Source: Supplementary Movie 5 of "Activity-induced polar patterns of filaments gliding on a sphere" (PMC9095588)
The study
A cell-free system. The authors enclose short actin filaments (most common length about 0.6 µm; rabbit muscle actin) in giant lipid vesicles. Biotinylated heavy meromyosin motors, attached through streptavidin to biotinylated lipids on the inner membrane leaflet, propel the filaments using ATP. The polymer PEG pushes the filaments against the membrane. The authors ask how the closed, curved surface affects the filaments' collective organisation, at different actin concentrations.

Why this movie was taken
To follow one vesicle over time, soon after production, at 300 nM encapsulated actin. Single panel, time-lapse confocal imaging; the matching figure shows z-projections, so near and far sides of the vesicle may overlap. The only label is Alexa Fluor 488 phalloidin on actin filaments, shown in a false-colour intensity scale (dark purple low, orange-yellow high). Motors and membrane are not labelled. Printed clock (read as h:min:s) runs from 00:00:00 to 00:56:24, 95 frames, about 36 s apart if evenly spaced. Scale bar 10 µm.

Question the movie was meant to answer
How does the distribution of actin filaments on the vesicle surface change over time, and how does it move?

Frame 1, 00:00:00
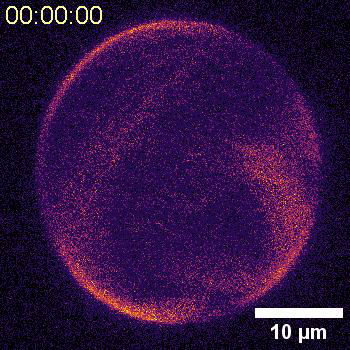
Heavy meromyosin motors, tethered to the inner leaflet of this roughly 32–34 µm vesicle, propel short actin filaments along the membrane by hydrolysing ATP, while PEG's crowding force holds the filaments against the surface. Each motor steps toward the filament's barbed end, so an anchored motor layer drives the filament forward with its pointed end leading. On flat motor-coated surfaces, dense gliding filaments are known to align through collisions and form moving streams or clusters. Here the surface is closed and curved: streams have no boundary to escape across and must meet or circle back, and a fully aligned layer on a sphere must contain defects. The movie asks where the actin gathers and whether that pattern travels.

At this first time point the filaments are membrane-associated but already unevenly spread. Actin is dense along stretches of the rim and in a broad, diffuse band several micrometres wide curving over one flank, with a fainter band on the opposite side and sparse membrane between. Edge-on viewing exaggerates the rim signal, but not the gaps along it. The bands are many filament lengths across, so they are probably loose populations beginning to align, or uneven loading left from vesicle production. A still frame cannot show gliding, and individual filaments and their polarity are unresolved.

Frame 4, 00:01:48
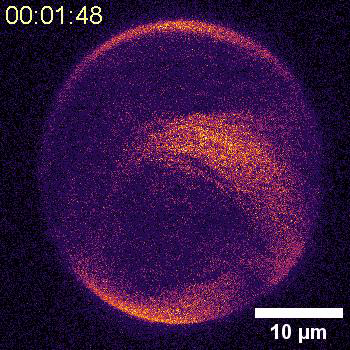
Motor-driven filaments are now probably travelling as a collective stream. The dense flank population advances over the vesicle face and curves toward the opposite side, its front covering about 12-14 µm in 108 s: roughly 7 µm in the first 36 s (0.2 µm/s in projection), then about 0.1 µm/s. The front frays into fine streaks along its path, then broadens and fills in while the flank behind it thins. This favours many filaments sharing direction and polarity, probably through collisions that align them, as in flat HMM assays (PMC5489493), although single filaments are still unresolved.

Lower-rim actin creeps 3-4 µm along the outline (about 0.03 µm/s) in the same sense as the stream around the depleted area. Upper-rim actin shifts the opposite way around the outline, as the faint band on the far flank fades. These unequal and opposing shifts rule out simple in-plane spinning of the vesicle and favour motor-driven flow, though rolling could still contribute. A lone stream in a companion vesicle of this study, with less actin, moves at only about 0.03-0.05 µm/s. The first burst is therefore probably not gliding alone; rolling, or filaments arriving or aligning ahead of the front, could add to it. Membrane-anchored motors can slip in fluid lipid, which slows gliding for kinesin (PMC6610617) and may do so here.

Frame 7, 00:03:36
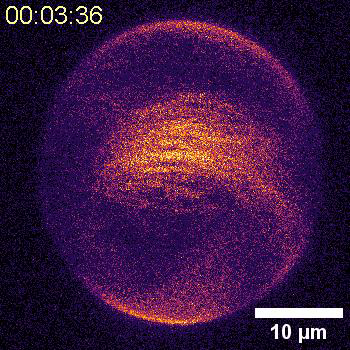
The filaments are now accumulating on the vesicle face faster than they leave it, turning the stream into a dense patch. Its front gains about 4-5 µm in 108 s (roughly 0.04 µm/s), less than half its recent pace, while the patch roughly doubles in width to about 12 µm and its trailing arm along the flank thins. Filaments probably keep arriving from behind while crowding, changing direction or motor slip slows those ahead; lateral spreading would also slow the front. Fine streaks first appear along the inner edge, then through the patch, lying roughly along the earlier path. They suggest filaments aligning into parallel lanes, though streaks do not reveal polarity.

Upper-rim actin keeps shifting toward the flank the stream came from. Lower-rim actin keeps creeping there too, another 3-4 µm at about 0.03 µm/s, with a depleted notch still separating it from the trailing arm. It therefore follows the stream around the depleted area, as a separate population. Some vesicle rolling remains possible, but rigid rolling alone would not explain the broadening and new streaks, so active reorganisation still fits better.

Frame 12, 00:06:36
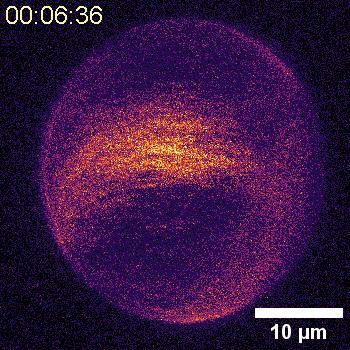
The filaments are stretching the crowded patch into a long curved stream, and a second population is joining its tail. The front advances about 5-7 µm in 180 s (roughly 0.03-0.04 µm/s in projection, an underestimate as it nears the steep rim), then turns down along the opposite rim. The densest region meanwhile shifts much less and stays mid-face, so the band lengthens rather than moving as a block, which weakens rigid rolling as the sole cause. Stragglers along its inner edge thin or join the band, leaving a sharper boundary, as expected if collisions keep recruiting filaments into a shared direction.

Behind it, lower-rim actin spreads and shifts up the flank the stream came from. The notch that separated it from the trailing arm fills by about 00:05:24, so two populations now run on into one another along a broad, dilute path, probably merging. Actin surrounds most of a depleted area, with the remaining gap at the lower opposite rim. This looks like an incipient vortex, as motors propel filaments that cannot leave the closed surface, although individual filament paths are unresolved. Upper-rim actin shifts toward that same flank while fading, perhaps part of a return flow on the far side.

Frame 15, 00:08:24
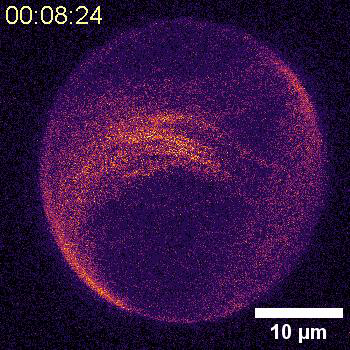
The stream is now draining forward, as filaments leave the crowded mid-face region for the rim ahead faster than others replace them. The band dims and narrows from about 12 to 7-8 µm, while dense actin extends down the opposite flank onto the lower rim, its front advancing roughly 10 µm in 108 s (about 0.1 µm/s). Edge-on viewing amplifies this rim signal, but not its steady progress. The remaining band separates into curved lanes with depleted gaps, as expected when filaments align and gather along shared paths.

The depleted area keeps its place and gains a rounder, sharper border as actin encloses it almost completely: the stream on one side, dilute lower-rim actin climbing the trailing flank on the other. This strengthens the case for a vortex-like circulation around it, although the loop is very uneven in density.

Actin on the upper trailing rim fades. From 00:07:48 the trailing rim brightens again just beyond where the climbing population had reached, and this actin spreads mostly toward the upper outline, in the same sense as the main front. It may be those climbing filaments gathering; arrivals from the far side could add to it.

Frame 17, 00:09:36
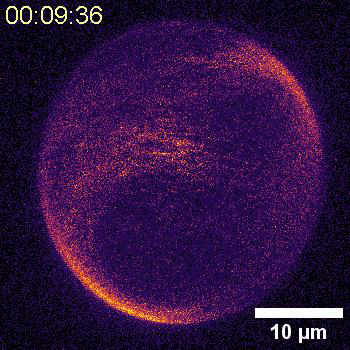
The filaments now look organised into two successive waves circulating in the same sense. The leading wave keeps draining out of the mid-face and packing along the opposite flank and lower rim, where its front gains roughly 8-9 µm in 72 s (about 0.12 µm/s). It slows after the first 36 s, perhaps through crowding. Behind it the mid-face band breaks into fine, separated streaks and its tail retreats the same way. Bleaching alone cannot explain that dimming, since actin brightens at the rim.

A second population spills off the upper trailing rim onto the upper face, its streaked front advancing about 10 µm. It probably includes the lower-rim filaments that climbed this flank over the preceding minutes, so part of it may be actin going round rather than new arrivals. Its brightness suggests that filaments from the far side or the former upper-rim patch also join it.

The depleted centre persists but opens toward the thinning trailing flank, so the loop is not a continuous ring. This shared sense makes in-plane spinning worth reconsidering, yet the mid-face streaks do not turn with the rim, which still favours motor-driven flow.

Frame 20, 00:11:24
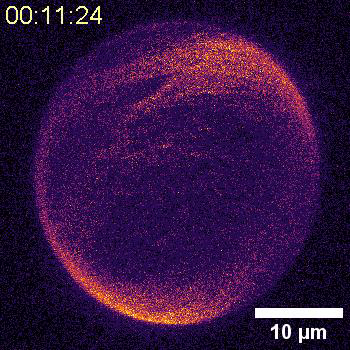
The second wave is flooding onto the upper face while the first empties from it, so collective flow keeps renewing the actin here. The new wave barely advances for 36 s, then its front gains about 6 µm over the next 72 s. Its band roughly doubles in width to 7 µm while the rim behind stays bright, so filaments probably keep arriving from the far side. Its front forks around a depleted wedge: one prong follows the upper outline, the other bends toward mid-face. Collisions may be sorting filaments into separate lanes, although two converging streams could look similar.

The first wave's mid-face streaks fade to remnants. On the lower rim, the densest actin stays nearly in place, but dilute actin spreads inward and toward the trailing flank. This suggests crowded filaments fanning out, or turning around the depleted centre, and partly restores the loop. A focus shift could widen the rim bands, but would not readily explain the fork's directed advance. Whether the same filaments recirculate remains unresolved.

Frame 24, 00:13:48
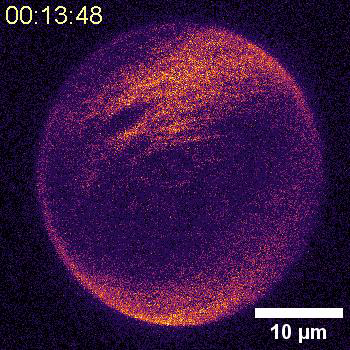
The second wave is turning inward onto the mid-face, broadly retracing the first stream's route, so collective gliding repeatedly sends actin along this path. The fork's branch point advances about 5 µm in the first 108 s (roughly 0.05 µm/s), then nearly stalls as the prongs brighten and the band fans to about 9 µm. As in the first wave, filaments probably arrive faster than they leave, and crowding or motor slip slows those ahead. Fine streaks emerge along the inner edge, suggesting local alignment. The depleted wedge travels with the fork and narrows, so it is probably a gap carried by the flow rather than a fixed obstacle.

The first wave's mid-face remnants disappear by 00:12:36. Its lower-rim actin thins on the opposite-flank side while a dilute band extends up the trailing flank, supporting a turn around the depleted centre. These movements are too unequal in speed and direction for rigid in-plane spinning alone, although slower vesicle rotation could contribute.

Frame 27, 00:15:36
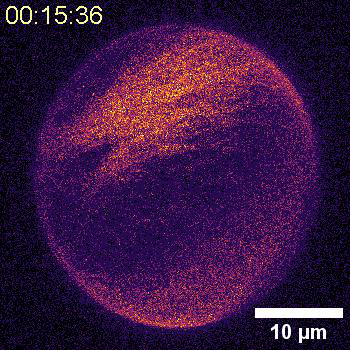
The second wave is moving again after its brief stall, and filaments now leave the upper trailing rim faster than they are replaced there. That rim dims while the densest actin shifts onto the upper face. The outer prong reaches the opposite flank, the other bends into mid-face, and a depleted strip opens along the upper outline. This resembles the first stream about 9 min earlier (00:06:36), suggesting recurring circulation, though one repeat cannot establish a period.

The narrowing wedge between the prongs travels roughly 5 µm in 108 s (about 0.05 µm/s in projection), close to the speed of a lone stream in the companion vesicle. Neighbouring filaments are thus carried forward together, probably with shared polarity. The wedge keeps nearly the same orientation as it moves around the depleted centre. Rigid in-plane spinning would have turned it visibly, so flow still fits better.

First-wave actin thins along the lower rim, and a broad, dilute band spreads inward and up the trailing flank toward the second wave's tail. This strengthens the case for a turn around the depleted centre, with filaments probably fanning out as crowding eases. Actin surrounds most of that centre, leaving a gap at the opposite flank.

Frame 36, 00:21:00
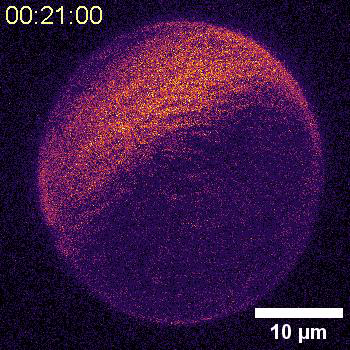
The filaments close a loop around the depleted centre and then merge into one broad, continuous stream across the upper face. The wedge travels about 9-10 µm to the opposite flank in the first 216 s (roughly 0.045 µm/s), then seems to slow as it reaches the steep rim. Meanwhile dilute first-wave actin climbs the trailing flank into the second wave's tail. At 00:16:12-00:17:24 actin therefore surrounds nearly the whole depleted centre, as in a vortex, with only a weak gap at the lower opposite flank.

The loop does not last. By about 00:18:00 the lower rim is almost empty and the trailing flank then thins too, yet the visible actin hardly falls in total. This suggests that many of these filaments merged into the stream, while others may have moved to the far side; bleaching alone cannot explain it. The prongs blur together, the densest actin stays on the upper face, and the upper trailing rim rebrightens. By 00:21:00 fine streaks follow the band's curve and inner stragglers have thinned, leaving a sharper edge, consistent with collisions recruiting filaments into a common direction. The separate waves have become one stream, which does not drain as the first did.

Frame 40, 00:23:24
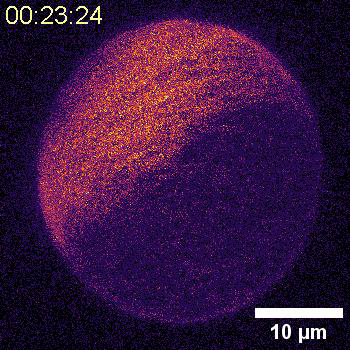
The filaments are consolidating into one wide stream that covers the upper face out to the vesicle outline. The band widens from roughly 11 to 13-15 µm as the depleted strip along the upper outline fills in, and its densest region shifts toward the opposite flank. The upper trailing rim dims, fastest in the second half, so fewer filaments are probably arriving there.

The inner boundary moves unequally: it hardly shifts at mid-face, creeps about 2 µm into the depleted area toward the opposite flank, and draws back about 5 µm along the upper trailing rim. The band as a whole is therefore starting to swing toward the opposite flank. This could be a slow drift of the stream's path while filaments glide along it, with the border kept by mutual alignment, or a slow rolling of the vesicle that carries the band. Faint streaks beyond the border come and go without building a second lane.

Actin brightens on the opposite flank and its edge there advances about 2-3 µm, while the lower rim stays sparse. Filaments may be crowding there or passing onto the unseen far side, so where the stream closes cannot be seen.

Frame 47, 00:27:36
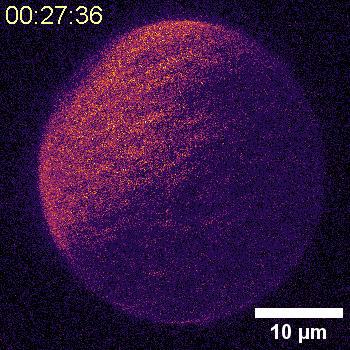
The second stream is draining as a broad sheet rather than travelling as a compact wave, because filaments leave the trailing side faster than new ones arrive. Its tail retreats from the upper trailing rim by roughly 8-10 µm in 252 s (about 0.03-0.04 µm/s in projection), and the depleted area widens behind it. The thinning tail splits into fine, roughly parallel lanes, probably filaments already aligned by collisions and now spaced out enough to see.

The inner border also changes: a dense lane builds along it by 00:25:12, then it loosens and streaks spread a few micrometres into the depleted area. Weaker supply and fewer collisions may let filaments stray. From about 00:26:00 the border steepens by roughly 10-15°, so the band keeps swinging toward the opposite flank.

Actin on the opposite flank stays dense, but its leading edge hardly advances. Filaments are therefore probably crowding there or leaving for the far side; bleaching could add to the overall dimming but not this directed emptying. The upper outline stays bright, so some filaments may still be entering there.

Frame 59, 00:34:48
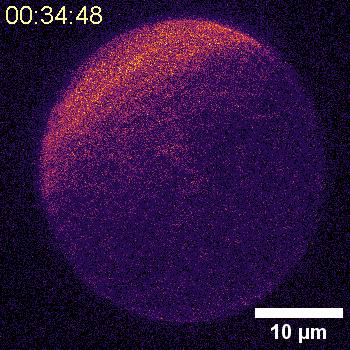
The filaments are withdrawing from the face and concentrating into one band along the upper outline. The dense sheet, roughly 14-15 µm wide, becomes a 7-9 µm band whose densest actin lies just inside the rim, leaving dilute streaks mid-face. Collisional recruitment probably helps keep the filaments together, although steep viewing near the outline narrows the band and enhances its signal. In-view actin falls by about a fifth, so part of it has probably gone to the far side.

Flow continues inside: before the main retreat, from 00:28:48 to 00:30:36, a depleted slit slides about 5 µm along the band toward the opposite flank (roughly 0.045 µm/s), the pace of a lone gliding stream in the companion vesicle. The band as a whole then swings back the other way. Its downstream end retreats 7-8 µm up that flank, mostly after 00:31:12, while the upper trailing rim gradually refills over 4-5 µm.

Filaments may thus glide through a stream whose path drifts over the vesicle, against the flow at this moment. Vesicle rotation or rolling could also carry the band, and regains weight here. Whether it closes into a belt on the far side is unseen.

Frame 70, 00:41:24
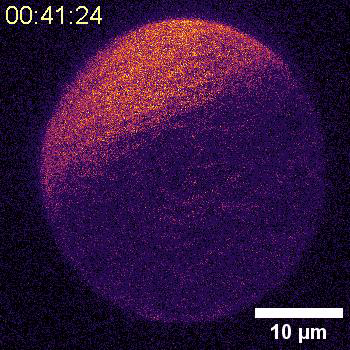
The filaments pack into one sharply bordered stream and then spread back across the upper face. By 00:38:24 the mid-face stragglers have largely thinned, as expected if collisions recruit or clear them. The band then brightens and widens to roughly 10-11 µm, its inner edge creeping only about 1-2 µm over the last 180 s (about 0.01 µm/s), while its end reaches about 3 µm farther down the upper trailing rim. In-view actin rises by about a fifth despite repeated imaging, so filaments are coming back into view, from the far side or carried by the band's slow swing, and bleaching is limited.

Short streaks ahead of the border, such as one at 00:39:00, appear and vanish between frames 36 s apart, so neither their speed nor their direction can be followed. The border's slow creep therefore says how the path moves, not how fast filaments glide along it; vesicle rolling could cause some of that drift.

From about 00:37:12 to 00:39:36 a dim strip about 2 µm wide separates the band from part of the upper outline, then refills. The strip is as bright as the depleted interior, not the outside medium, and the outline there keeps its place. It is therefore a local gap in actin beneath an undeformed membrane.

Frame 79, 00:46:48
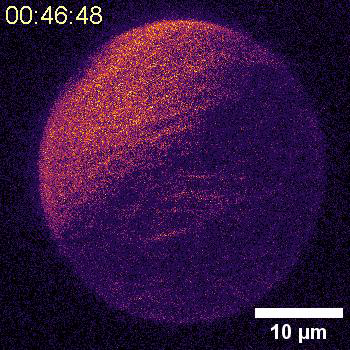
The stream is drifting toward the opposite flank and losing its sharp inner border, so the packed state was again temporary. Its leading end creeps about 4-5 µm down that flank in 324 s (roughly 0.015 µm/s), fairly steadily. The upper trailing rim stays well filled until about 00:44:24 and then thins, as fewer filaments arrive than leave. The leading end moves more slowly than the streaks seen earlier, which fits filaments gliding within a path that itself shifts slowly.

From 00:43:12 the border frays into fine streaks, and by 00:45:00 a depleted pocket separates some of them from the band. They lie at a shallower angle than the border, so small aligned bundles are probably diverging from the stream, or joining it from another path; their polarity is unresolved. The border tilts by roughly 15° while the mid-face streaks keep nearly their earlier orientation, which argues against rigid in-plane spinning, although rolling could still contribute.

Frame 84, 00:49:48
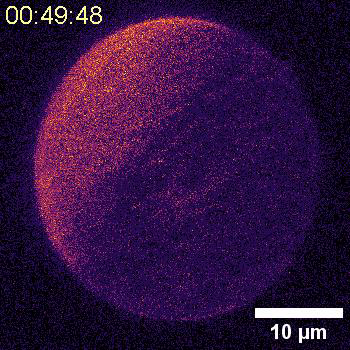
The stream is drawing in its stragglers and then draining from the face toward the opposite flank. Over the first 72 s the depleted pocket closes and a dense lane builds along the inner border. The mid-face streaks, which lay at a shallower angle, thin and reappear at about 25-30°, closer to that border, while the border itself steepens by roughly 10° over the whole interval. This suggests small bundles aligning with the stream or being replaced by aligned ones. The unequal turns argue against rigid in-plane spinning as the only cause, though the faint streaks may not be the same bundles.

From about 00:48:36 the band's inner part and upper trailing end thin, and its edge loosens. Actin on the opposite flank extends about 4-5 µm farther along the rim in 180 s (roughly 0.025 µm/s) and brightens late. Filaments are therefore probably gliding onto that flank faster than they are replaced upstream, or the whole band is swinging that way again, as it did around 00:25-00:28. Bleaching could add to the dimming but cannot explain the flank's gain; edge-on viewing and vesicle rolling could contribute to it.

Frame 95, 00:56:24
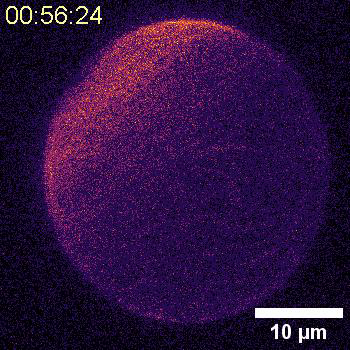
The filaments first spread thinly over the mid-face, then gather again along the upper outline, so the band swings back from the opposite flank. Until about 00:52:12 streaks persist beside the band and its border loosens; then the sheet thins, leaving a diffuse inner zone. From about 00:54:00 actin on the opposite flank dims and its dense end retreats roughly 5 µm, while the upper trailing rim refills by a few micrometres. This repeats the reversal seen after 00:31, again with gain at one end and loss at the other, as expected if the stream's path drifts or the vesicle slowly rolls. By the end a dense band about 6-7 µm wide crosses the upper flank, held together probably by alignment.

A narrow dim strip, 1-2 µm wide, opens between the band and part of the upper outline by 00:55:12 and makes the vesicle look flattened or dented. The strip is brighter than the outside medium, much like the actin-poor gap at 00:37-00:39 in the same place, and the outline changes by no more than about 0.5 µm, which the vesicle's small shift away from that side at the end can explain. A local gap in actin therefore fits better than a membrane dent. After 56 min the actin remains polarised to one side but mobile; where the stream closes on the far side is unseen.

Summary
Membrane-anchored heavy meromyosin uses ATP to propel short actin filaments along the inside of the vesicle, while PEG holds them against it. Collisions probably align neighbours, so filaments move as streams that cannot leave the closed surface. At 00:00:00 actin lies in loose, uneven bands. One population sweeps across the face (up to 0.2 µm/s at first, then 0.1 µm/s or less), crowds, stretches and by 00:08:24 drains onto the opposite flank and lower rim. Lower-rim actin creeps the same way round a depleted area and climbs the trailing flank. A second wave enters over the upper trailing rim from about 00:09 and retraces much of the first route. At about 00:07-00:08, and again at 00:16-00:17, actin nearly encircles the depleted centre, as in a vortex. The populations then merge, and by 00:21:00 one broad stream remains. It stays on one side, but swings back and forth along the outline, widening and narrowing, until 00:56:24. Filament polarity, individual paths and the far side remain unresolved.

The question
The movie largely answers this. Actin goes from several scattered bands (00:00:00), through streams that circulate in one sense around a depleted region and join (00:05-00:17), to one broad polarised stream (from 00:21:00) that keeps moving without settling. This fits multiple streams merging into a vortex, although the closed loop is seen only briefly and unevenly, and the later stream's return path is on the far side. Movement is directed: a depleted wedge and, later, a slit are carried along the stream at about 0.05 µm/s, the pace of a lone stream in a companion vesicle (0.03-0.05 µm/s). Unequal local movements, and a wedge that keeps its orientation, favour motor-driven flow over rigid in-plane spinning. The later swings of the whole band could be a drifting stream path or vesicle rolling.

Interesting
First, the second wave may not be new actin. The initial lower-rim population moves round the depleted centre and reaches the trailing flank by about 00:07-00:08, just before the second wave appears there. The first stream itself takes roughly 16-17 min to come round and join the second wave's tail. Confidence is moderate for the shared circulation, low for filament identity. Sparse, differently labelled filaments with fast volumetric imaging would test this.

Second, the merged band swings by about 40° along the outline, turning at about 00:20, 00:28, 00:39 and 00:53, while the amount of actin in view rises and falls (high near 00:23 and 00:45, low near 00:38 and 00:53). This suggests a slow precession of the vortex or rolling of the vesicle, with a cycle of roughly 20-25 min. The swings are secure; a true period is not, with fewer than two full cycles. The later visible peak is nearly as bright as the earlier one, so bleaching is modest. Membrane beads that report rolling would separate the causes.

Third, actin-poor strips recur between the band and the same stretch of upper outline, including 00:37-00:39 and the end, and mimic a dent. The outline itself hardly changes, so they are probably gaps in actin, perhaps the centre of a vortex seen edge-on. Confidence in that last idea is low; a membrane dye and full three-dimensional stacks would help.

